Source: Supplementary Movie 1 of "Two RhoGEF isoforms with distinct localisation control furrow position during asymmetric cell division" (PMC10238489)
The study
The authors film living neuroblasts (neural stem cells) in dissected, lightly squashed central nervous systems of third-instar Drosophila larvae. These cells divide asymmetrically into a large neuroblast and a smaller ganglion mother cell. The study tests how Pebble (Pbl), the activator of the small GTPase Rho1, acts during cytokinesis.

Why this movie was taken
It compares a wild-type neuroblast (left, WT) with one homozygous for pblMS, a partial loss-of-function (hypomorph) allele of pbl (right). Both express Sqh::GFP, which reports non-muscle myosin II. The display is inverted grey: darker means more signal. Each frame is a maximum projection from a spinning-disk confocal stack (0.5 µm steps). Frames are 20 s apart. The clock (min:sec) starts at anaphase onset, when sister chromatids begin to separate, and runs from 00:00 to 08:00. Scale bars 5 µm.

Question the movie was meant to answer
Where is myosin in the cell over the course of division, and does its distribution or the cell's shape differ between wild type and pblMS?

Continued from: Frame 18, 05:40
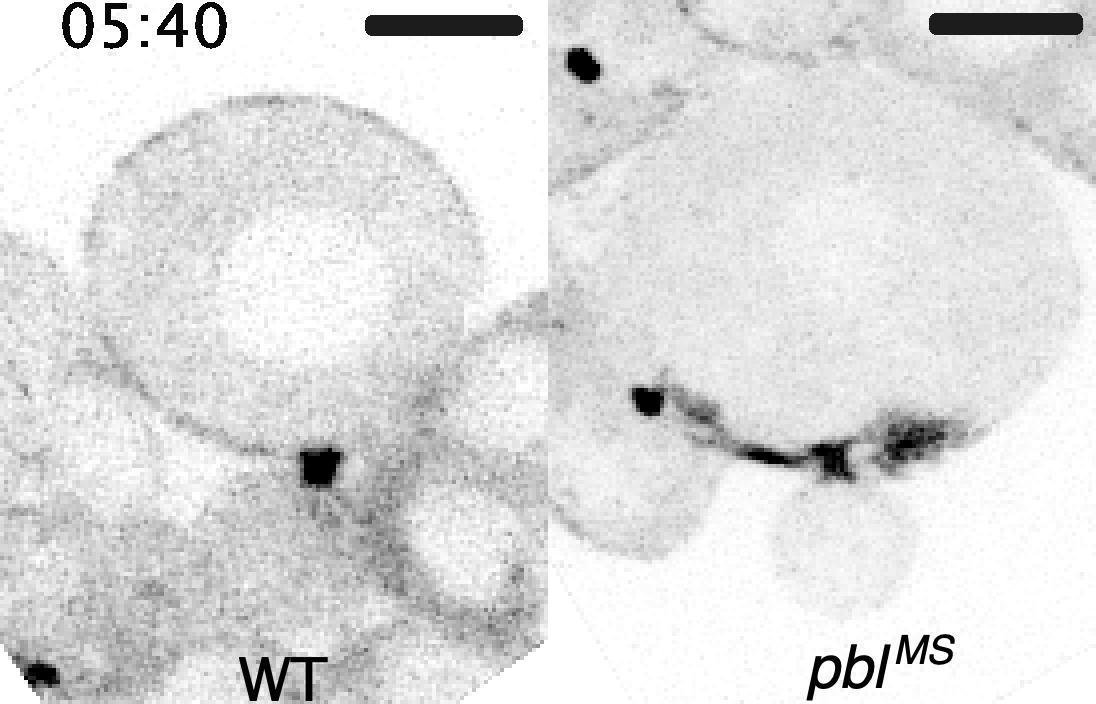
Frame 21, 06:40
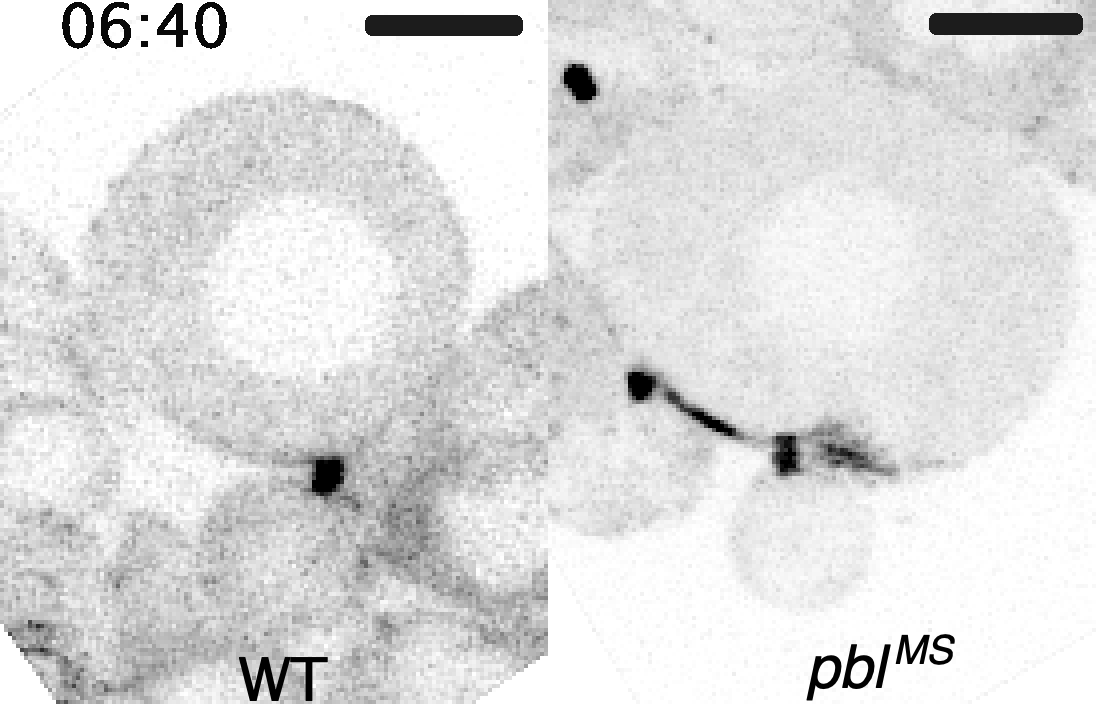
Wild type settles into interphase while pblMS compacts its closed neck and still contracts one side of its cortex. In wild type, the last dome myosin fades until it barely exceeds the cytoplasmic signal, while the nucleus grows from about 5.4 to 6 µm, as expected when a reformed envelope imports protein. The midbody-like mass remains, about 1 µm wide.

The pblMS ring narrows from about 1.2 to 0.8 µm, slightly slimmer than wild type's mass, leaving a short bar on the neck. This is probably an early midbody compacting after closure. The adjoining myosin band thins into a taut cord reaching the old spot. The spot-to-ring distance shortens from roughly 6.4 to 5.3 µm, and the neck and bud shift toward the nearly stationary spot. Unbalanced contraction is probably dragging them, although squash-induced rotation could contribute. The opposite clump follows, then flattens and weakens, suggesting release. The far dome gains no myosin rim, but its nucleus is clearer and grows from about 4.5 to 5.5 µm, supporting delayed rather than blocked mitotic exit.

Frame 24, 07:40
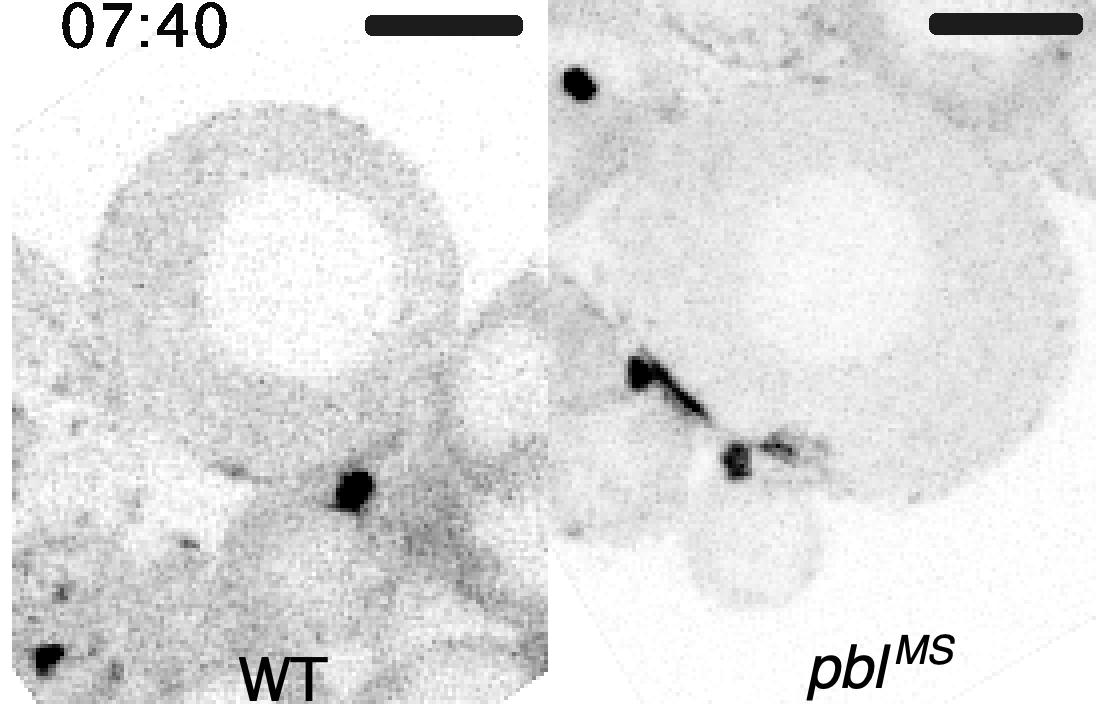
Wild type is now essentially quiet in interphase, while the pblMS neuroblast is near the end of division but still has active myosin on one side of its neck. In wild type, the dome cortex stays free of a myosin rim and the nucleus grows slowly, from about 6 to 6.4 µm, so nuclear import probably continues. The dense midbody-like mass persists, shifting slightly.

In pblMS, the myosin cord keeps shortening: the spot-to-ring distance falls from about 5.3 to 4.2 µm, nearly all by 07:20, then stalls. The neck and bud are drawn further toward the spot, and the cord's link to the ring becomes a faint gap. The pull is probably weakening, or the cord is detaching. On the opposite flank, the clump shrinks and fades as the dome edge beyond it bulges outward, as expected if that cortex is relaxing while the other side contracts. The ring stays a bar under 0.9 µm wide, so a midbody has probably formed. The far dome never gains a complete rim, yet its nucleus grows from about 5.5 to 6.1 µm and becomes clearer, so mitotic exit proceeds without one. The neck-side myosin thus outlasts nuclear reformation, unlike wild type's rim.

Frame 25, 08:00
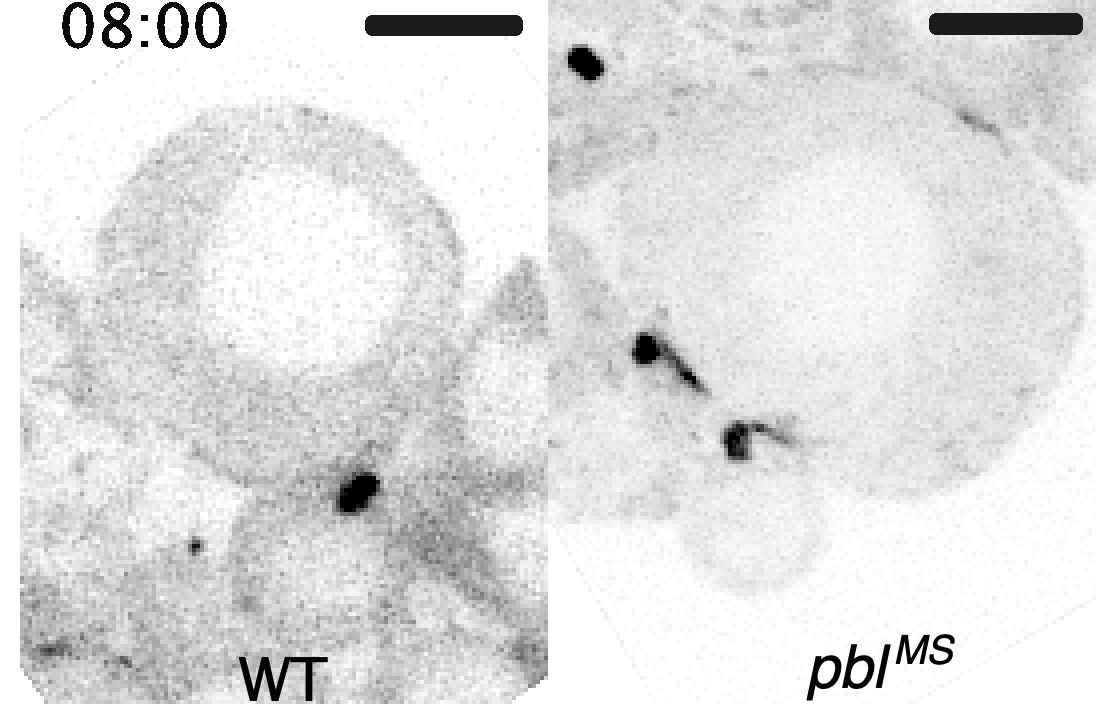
Both neuroblasts are now winding down, and pblMS is losing its remaining asymmetric myosin instead of contracting further. In pblMS, the cord thins and pales, but the spot-to-ring distance holds at about 4.2 µm, and spot, ring and bud shift together with the surrounding tissue. Myosin is therefore probably dissociating from a cord that no longer pulls, though a slight focus change could also dim it. On the opposite flank, the clump spreads into a thin strand that reaches the ring, consistent with dispersal along the cortex. The ring remains a compact, midbody-like bar. A short streak appears at the far dome edge, but it borders neighbouring tissue in a single frame, so it is not evidence of a rebuilt rim.

Wild type barely changes: its nucleus stays large, its dome rimless and its midbody-like mass dense. Across this pair, weakened Pebble still permits polar clearing and ring closure with only a brief lag, but myosin's return to the future neuroblast's cortex is patchy and lopsided. Abscission remains unresolved in both cells.

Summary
Non-muscle myosin II powers this unequal division by leaving the poles, concentrating at the equator and constricting the neck. At 00:00 myosin lines both round cells. By 01:40–02:00 both neuroblasts have cleared one pole and gathered myosin on their flanks, probably through cortical flow plus local Rho1-driven recruitment. Both furrow from about 02:20 and keep pace until about 03:40, forming a large dome (the future neuroblast) and, clearly in pblMS, a small bud.

Wild type then returns myosin to the dome from 03:00, completes an even rim by 03:40–04:40 and closes its ring near 04:20–04:40. This matches the known efflux of ring myosin into both daughters, which needs Pebble (PMC5569077). The rim fades from 05:00 as cytoplasmic myosin more than doubles and the nucleus reforms. In pblMS the ring reaches the same width about 40 s later, near 05:20, and matches wild type by 05:40. Myosin beside it gathers into clumps and a one-sided cord, which shortens as neck and bud shift sideways, then pales by 08:00. Both cells keep midbody-like masses; abscission is unresolved.

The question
Partly answered. Myosin goes from the whole cortex (00:00) to the flanks (02:00) and the furrow (03:00) in both cells. Wild type then adds a transient, even dome rim (03:40–04:40), with faint patches on the bud, and stays nearly circular until exit. In pblMS, ring-adjacent myosin is late, patchy and lopsided, the far dome and bud gain no complete rim, and the dome edge bulges locally while the neck and bud shift sideways (04:40–07:40). Closure lags briefly and is not blocked. The difference is clear for this pair and fits the loss of efflux in two-thirds of other pbl-mutant neuroblasts (PMC5569077), but one cell per genotype cannot assign it to Pebble. This movie alone cannot separate myosin flow from local recruitment.

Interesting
First, weakened Pebble seems to spare the ring but not the efflux. The pblMS bud gains no strong rim and its residual myosin stays on the neuroblast side of the neck, whereas wild type lines the dome and shows patches on the bud. Controls in the study's other movies line both daughters, so the bare bud is probably part of the defect. Efflux may need more Rho1 activity than constriction. Confidence is moderate. Photoconverting ring myosin in pblMS, at graded Pebble doses, would test this.

Second, the pblMS cord shortens toward the old spot (06:00–07:20) as the bud approaches it. The spot, possibly an old midbody remnant, may anchor contraction; squash-induced rotation could mimic this. Confidence is low. Laser-cutting the cord should produce recoil if it bears tension, and a midbody marker would identify the spot.

Third, wild-type rim loss coincides with nuclear reappearance, as expected if nuclear sequestration of Pebble ends cortical myosin activity; Pebble that cannot enter the nucleus prolongs it (PMC5569077). The pblMS nucleus clears roughly half a minute to a minute later, yet the cord and clump persist for about two minutes after it is visible. Residual neck-side myosin may therefore escape this switch. I am fairly sure of the timing but unsure of the cause. Imaging myosin with a nuclear-import reporter in many pblMS cells, and inhibiting Rok, would test it.

